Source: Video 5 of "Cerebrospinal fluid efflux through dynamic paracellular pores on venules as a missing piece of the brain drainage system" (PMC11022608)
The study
The authors inject tracers into the CSF or brain tissue of anaesthetised mice and ask by which routes CSF and interstitial solutes leave the brain, and whether zinc or Alzheimer's disease (AD) pathology alters this.

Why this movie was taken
It belongs to the comparison of AD model mice (APP/PS1, male, 13-18 months) with healthy mice. FD4 (4 kDa fluorescein-dextran, green) was infused into the cisterna magna to label CSF, and the cortex was filmed live through a closed cranial window with the dura intact. It appears to be the CCD imaging mode (0-100 µm below the pia). Single green panel; no separate blood-label channel is shown. Scale bar 100 µm. No clock is printed; frame interval and time after injection are not given.

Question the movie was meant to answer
Where is the CSF tracer relative to the cortical blood vessels in an AD model mouse, and does its distribution change over time?

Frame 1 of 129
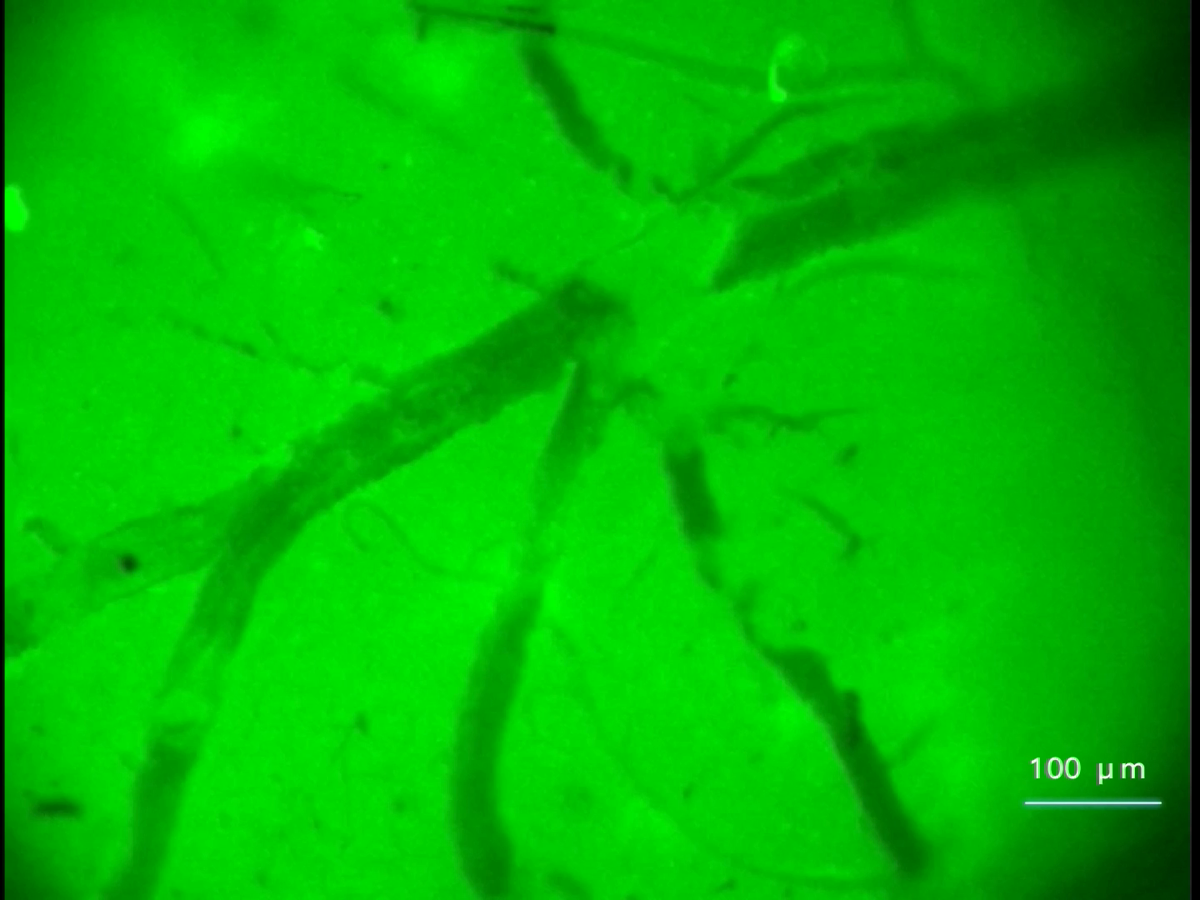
This is the surface of the living mouse cortex beneath intact dura, where pial vessels run through CSF in the subarachnoid space and send branches into the tissue. CSF bathes these vessels and exchanges with interstitial fluid, partly along perivascular spaces; how the solutes then leave, including whether any enter blood, is the open question. FD4 put into the cisterna magna reports where CSF solute has gone, here in an aged APP/PS1 mouse, in which vascular amyloid could alter these routes.

FD4 has already reached this region: signal fills the areas between vessels, although widefield imaging blends subarachnoid fluid, perivascular space and superficial cortex. The vessels stand out dark, probably because red cells absorb light and their lumens hold less tracer. No distinct bright sleeve follows most vessel walls.

The dark blood columns, roughly 25-70 µm wide, are uneven. In another movie of this same field, taken at an unknown time relative to this one, the broad trunk runs unbroken into the large upper vessel and the middle branch joins it. The confluence is therefore one vessel with side branches, yet here its column stops short on both sides, leaving a bright gap. Tracer-containing plasma between red cells could produce this, but so could sparse red cells, overlying fluorescence or vessels leaving focus. One frame cannot show flow, its direction or whether FD4 is intraluminal.

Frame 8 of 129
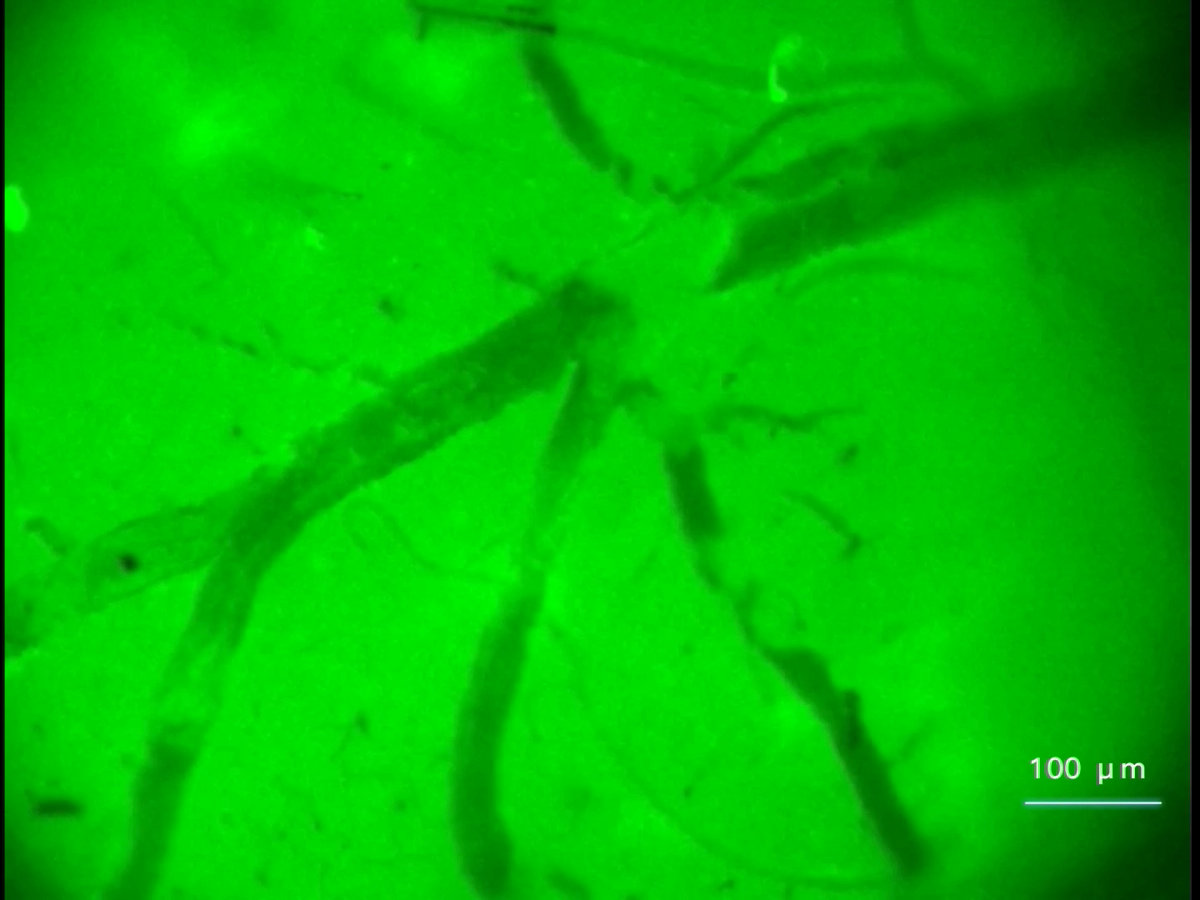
Blood in the trunk is creeping toward the confluence. By frame 8 its pale streaks and dark patches have shifted together along the vessel by about 3 µm, slightly more in the core than at the margins, and the middle branch's fainter texture has moved the same way. The dark pieces in the right-hand branch stay still, so a shift of the whole field cannot explain the motion. The moving patches are probably red-cell clumps and plasma-rich spaces carried by slow flow.

The blunt ends at the confluence and the pale break in the lower trunk do not travel with the blood. A free plasma gap should be carried along, so a fixed cause, such as fluorescence over the vessel or a flattened segment, fits better.

FD4 neither floods nor clears from the areas between vessels, and no bright perivascular sleeve forms. The elapsed time is unknown, and the file repeats each image three or four times, so the true speed cannot be given.

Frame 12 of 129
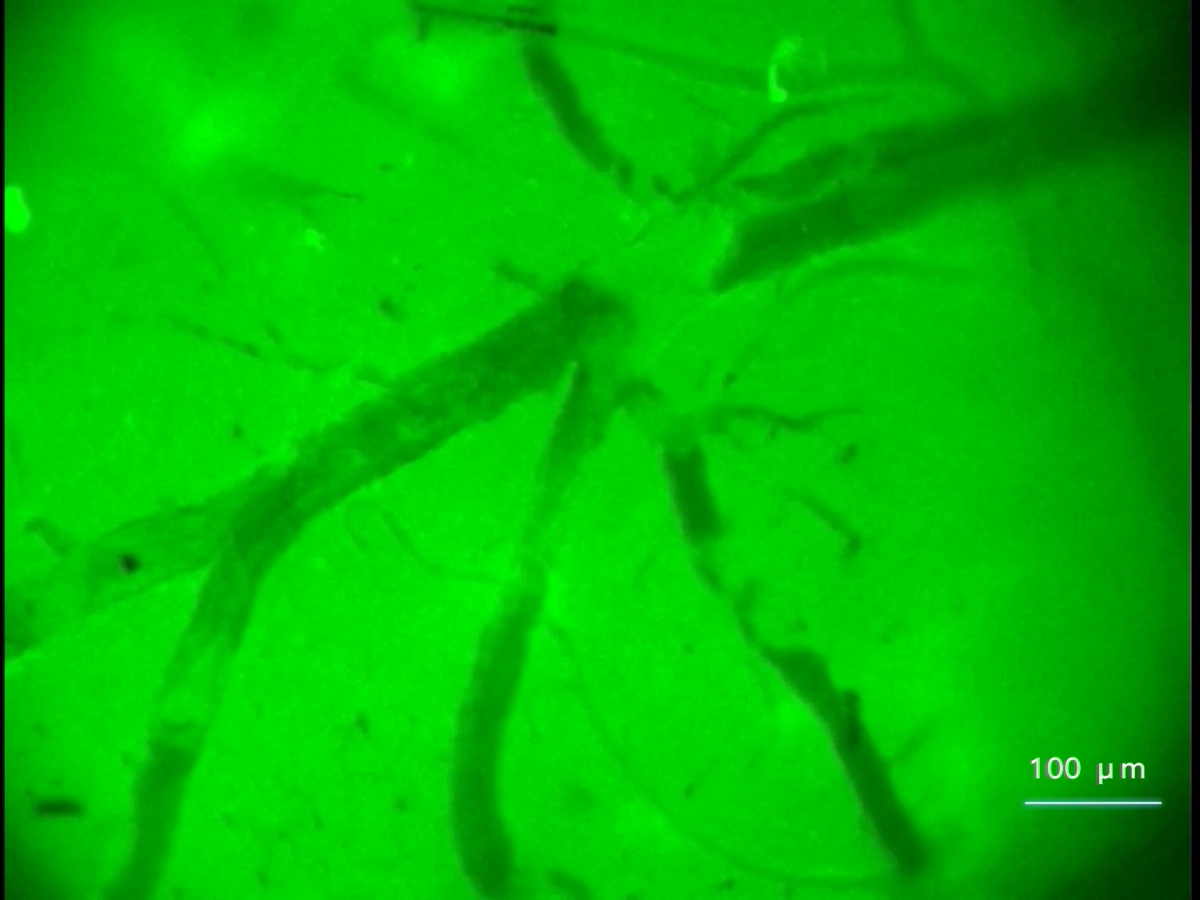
The trunk's blood continues toward the confluence by another 2 µm or so, with the pale and dark patches keeping their order as they move. The tissue above the trunk and the right-hand branch stay still within a few tenths of a micrometre, so the movement belongs to the vessel's contents rather than to breathing or pulse. The middle branch's column advances by about 1 µm in the same direction.

Vessel widths stay constant, giving no sign of vasomotion. FD4 still fills the areas between vessels without a new perivascular sleeve, and the slight dimming is field-wide, so it is not local clearance.

The breaks persist while red cells approach them from upstream. Cells may be passing where overlying fluorescence hides them, or through a lumen too shallow there to look dark. Stalled blood is now a poor explanation for the trunk, although FD4 inside the lumen remains unproven.

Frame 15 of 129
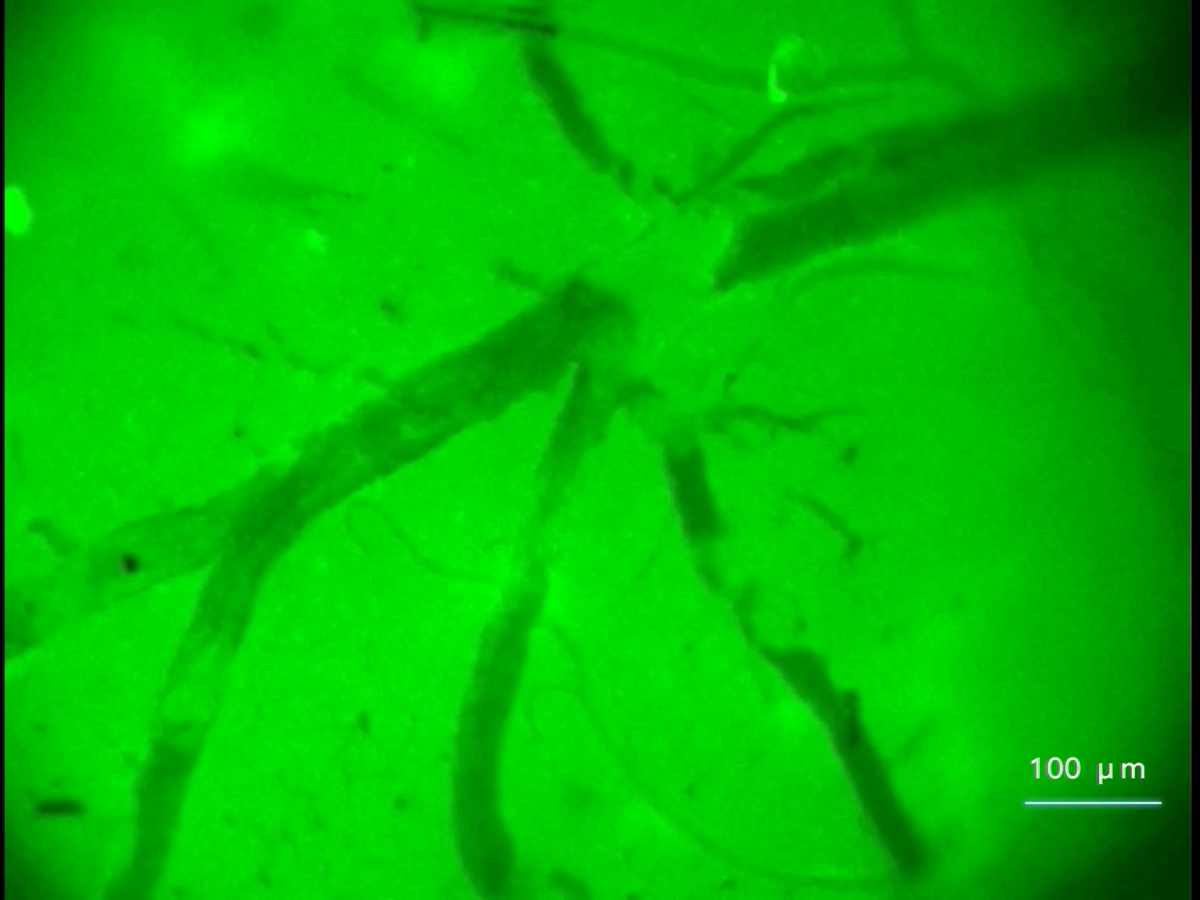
The trunk's blood advances toward the confluence by a further 1.7 µm while its calibre holds, and FD4 shows no local entry or clearance. The larger pale patches move with the dark ones rather than staying in place. The blunt ends at the confluence and the pale breaks in the lower trunk and middle branch do not move.

A hairpin-like thin process beside the middle branch becomes slightly clearer, probably through a small focus change. In another movie of the same field this process runs without a break across the middle branch into the curved line on its other side, so both belong to one fine, branched capillary or fibre that crosses the vessel. Here it is lost where it meets the bright zone by the faded stretch, which makes overlying fluorescence more plausible there.

Blood moving toward fixed breaks suggests that something outside the moving column hides or thins it at those places.

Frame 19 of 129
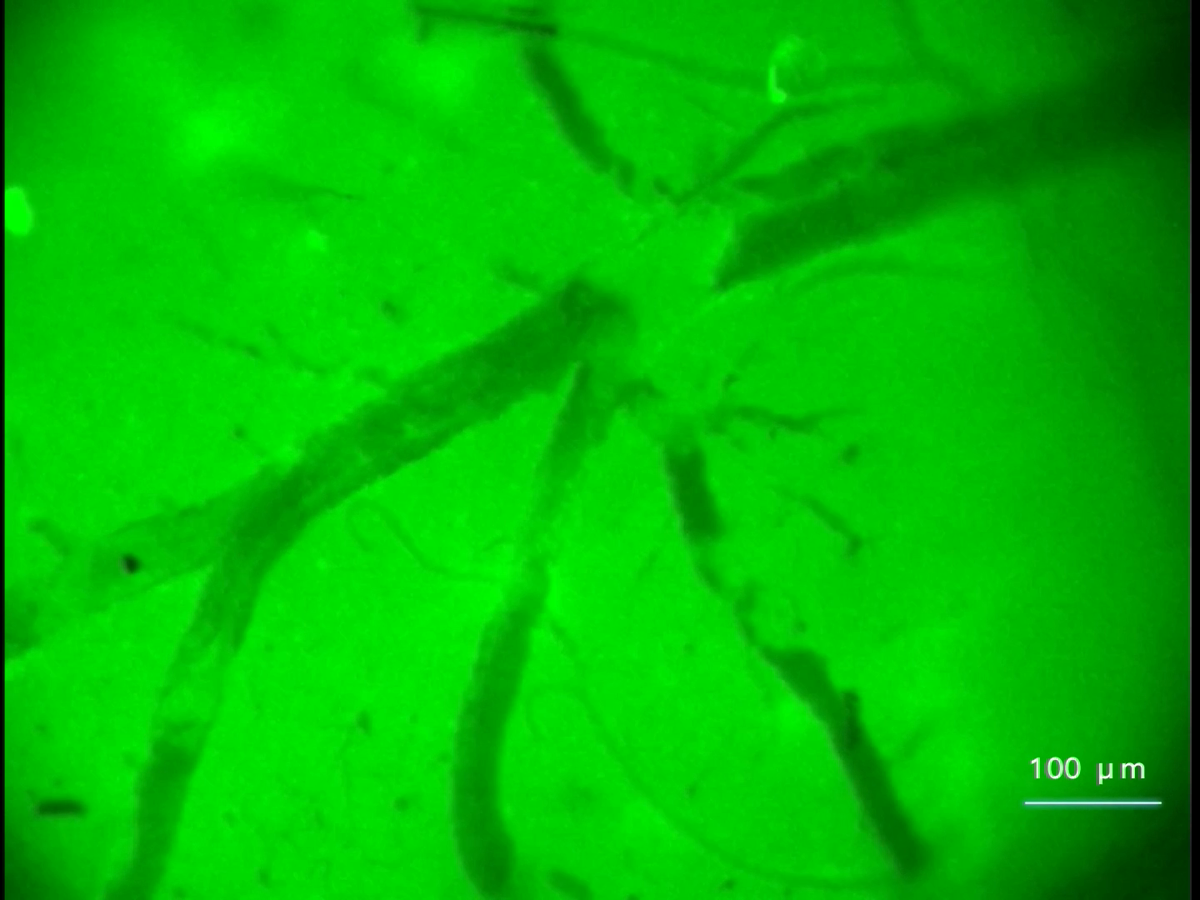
Blood in the trunk creeps on toward the confluence by about 2 µm, and vessel calibres hold. Much of the apparent rearrangement of its mottling is this shared displacement: the pale lengthwise streak near the lower wall moves with the patches around it. The field brightens by about 1% as a whole, so FD4 shows no local entry or clearance. The tissue beside the lower trunk shifts by roughly 1 µm, less than the blood does, and the right-hand branch stays still.

Faint parallel margins continue across the lower-trunk break and join the dark columns on either side, and the pale side branch is outlined in the same way. The vessel therefore probably remains near the focal plane, which weakens a deep dip as the explanation. In another movie of this field a pale break lies at the same place, so it is more likely a lasting feature of this segment than a chance plasma gap. Tracer over the vessel or a shallow lumen would fit; intraluminal FD4 is possible, not shown.

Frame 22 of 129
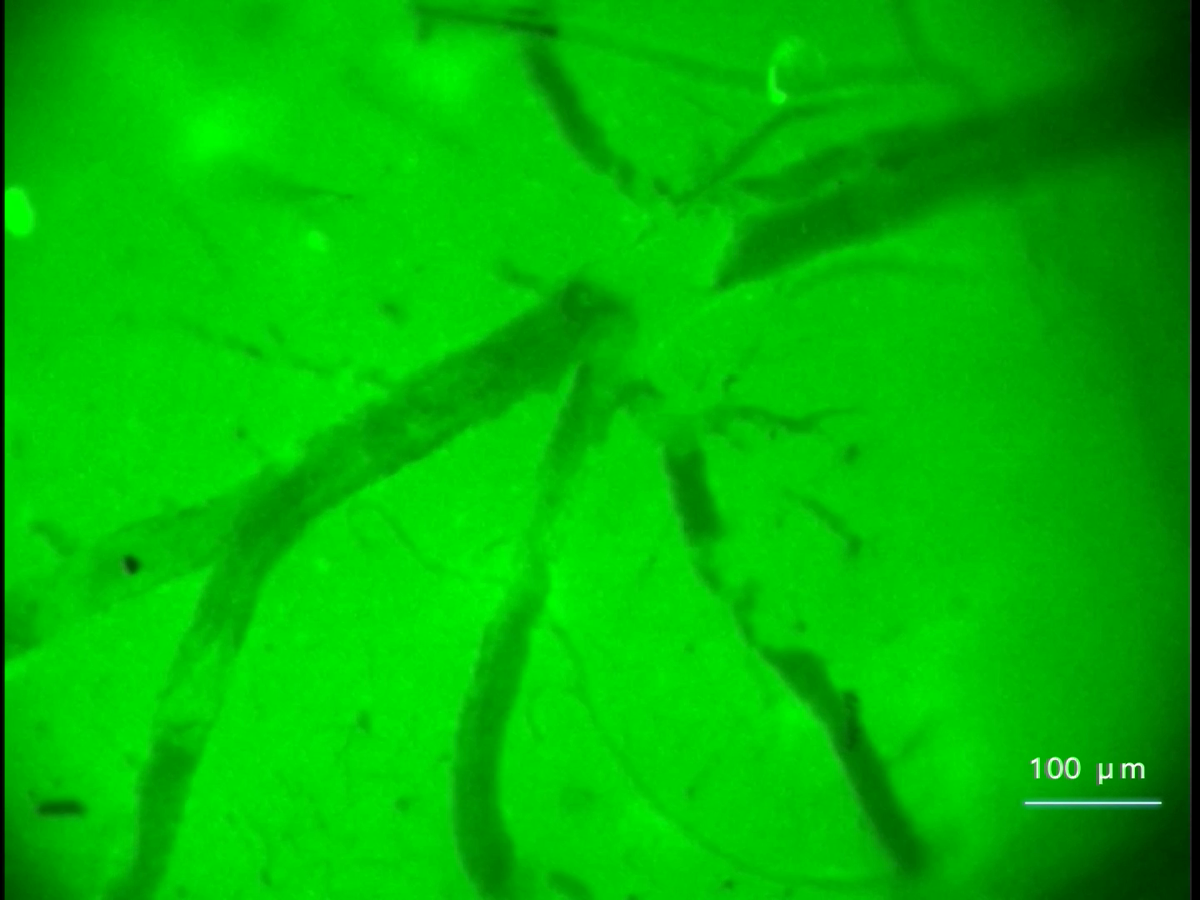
The trunk's blood moves another 2 µm or so toward the confluence, making about 11 µm since frame 1. The tissue beside the lower trunk has shifted by under 2 µm over the same period, so tissue motion explains only a small part. FD4 shows no local entry, clearance or sleeve, vessel calibre holds, and the slight dimming is shared across the field. The lower-trunk break keeps its outlined margins, and the confluence ends stay put.

The pale streak near the trunk's lower wall becomes less distinct, and the nearby hairpin-like process softens over the same interval, so a small local focus change blurs the streak while the patches keep travelling. The trunk, lower trunk and middle branch all carry their contents toward the confluence. Convergence of several branches suggests that these are venules or veins joining a larger one, although vessel type is not labelled.

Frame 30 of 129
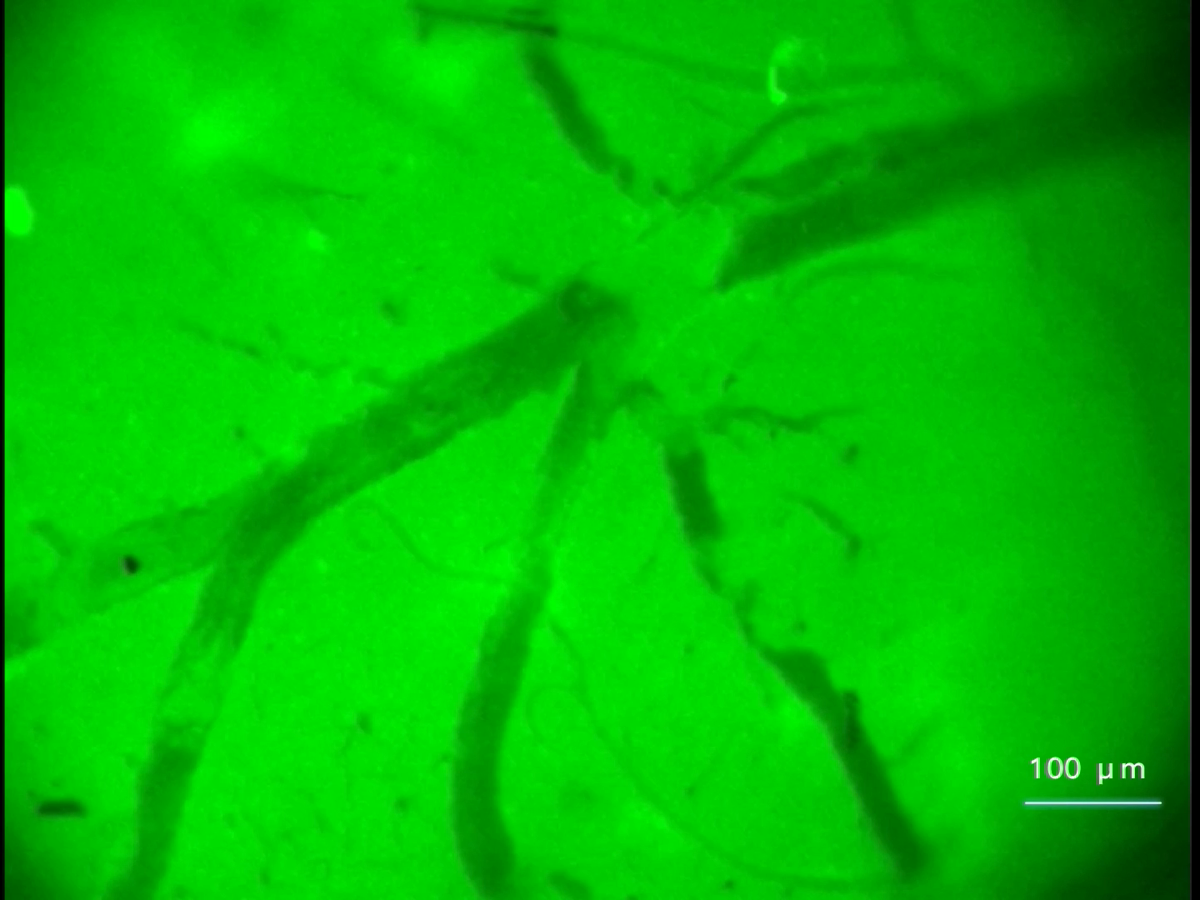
The trunk's blood gains another 3 µm toward the confluence, and the middle branch's contents advance in the same direction. The narrow neck beside the middle branch's shoulder is slightly darker by the end, as if red cells were being drawn into the faded stretch from the wider column beyond. That column keeps its shoulder, so the boundary stays while cells probably pass through it. FD4 neither gathers along the vessels nor clears locally, and vessel calibres hold.

The hairpin process and a small loop beside the middle branch sharpen again, which fits another small focus shift. The curved line on the branch's other side is the same fine structure crossing the vessel.

The breaks persist through this second focus change while blood moves on both sides of the confluence region, so simple misfocus is unlikely to cause them. Overlying fluorescence or a shallow lumen remains plausible.

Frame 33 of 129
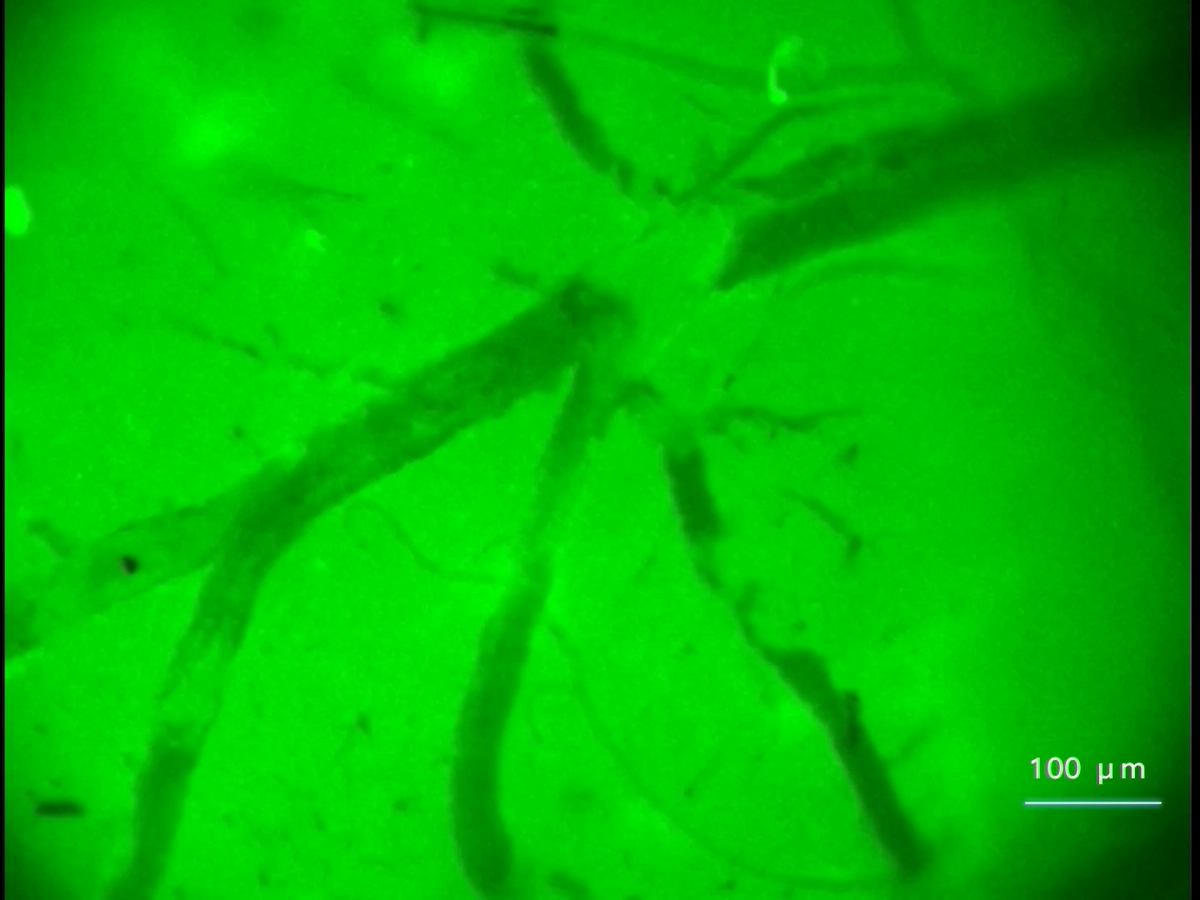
The trunk's blood advances about 1 µm toward the confluence, while FD4 forms no new perivascular sleeve and shows no local entry or clearance. The hairpin process keeps nearly the same clarity.

The two ends of the lower-trunk break differ in a useful way. On the confluence side, the dark column frays into strands separated by pale streaks; on the far side, it resumes more abruptly. Texture in the trunk on the confluence side has been moving away from the break, yet no widening empty space follows it, and the break's far edge does not retreat. Blood must therefore be replaced through the break or from the side branch, with red cells passing at a depth, or in a layer, where they do not look dark. Tracer overlying the vessel would produce this, and so could red cells spread thinly in plasma. Neither places FD4 in the lumen.

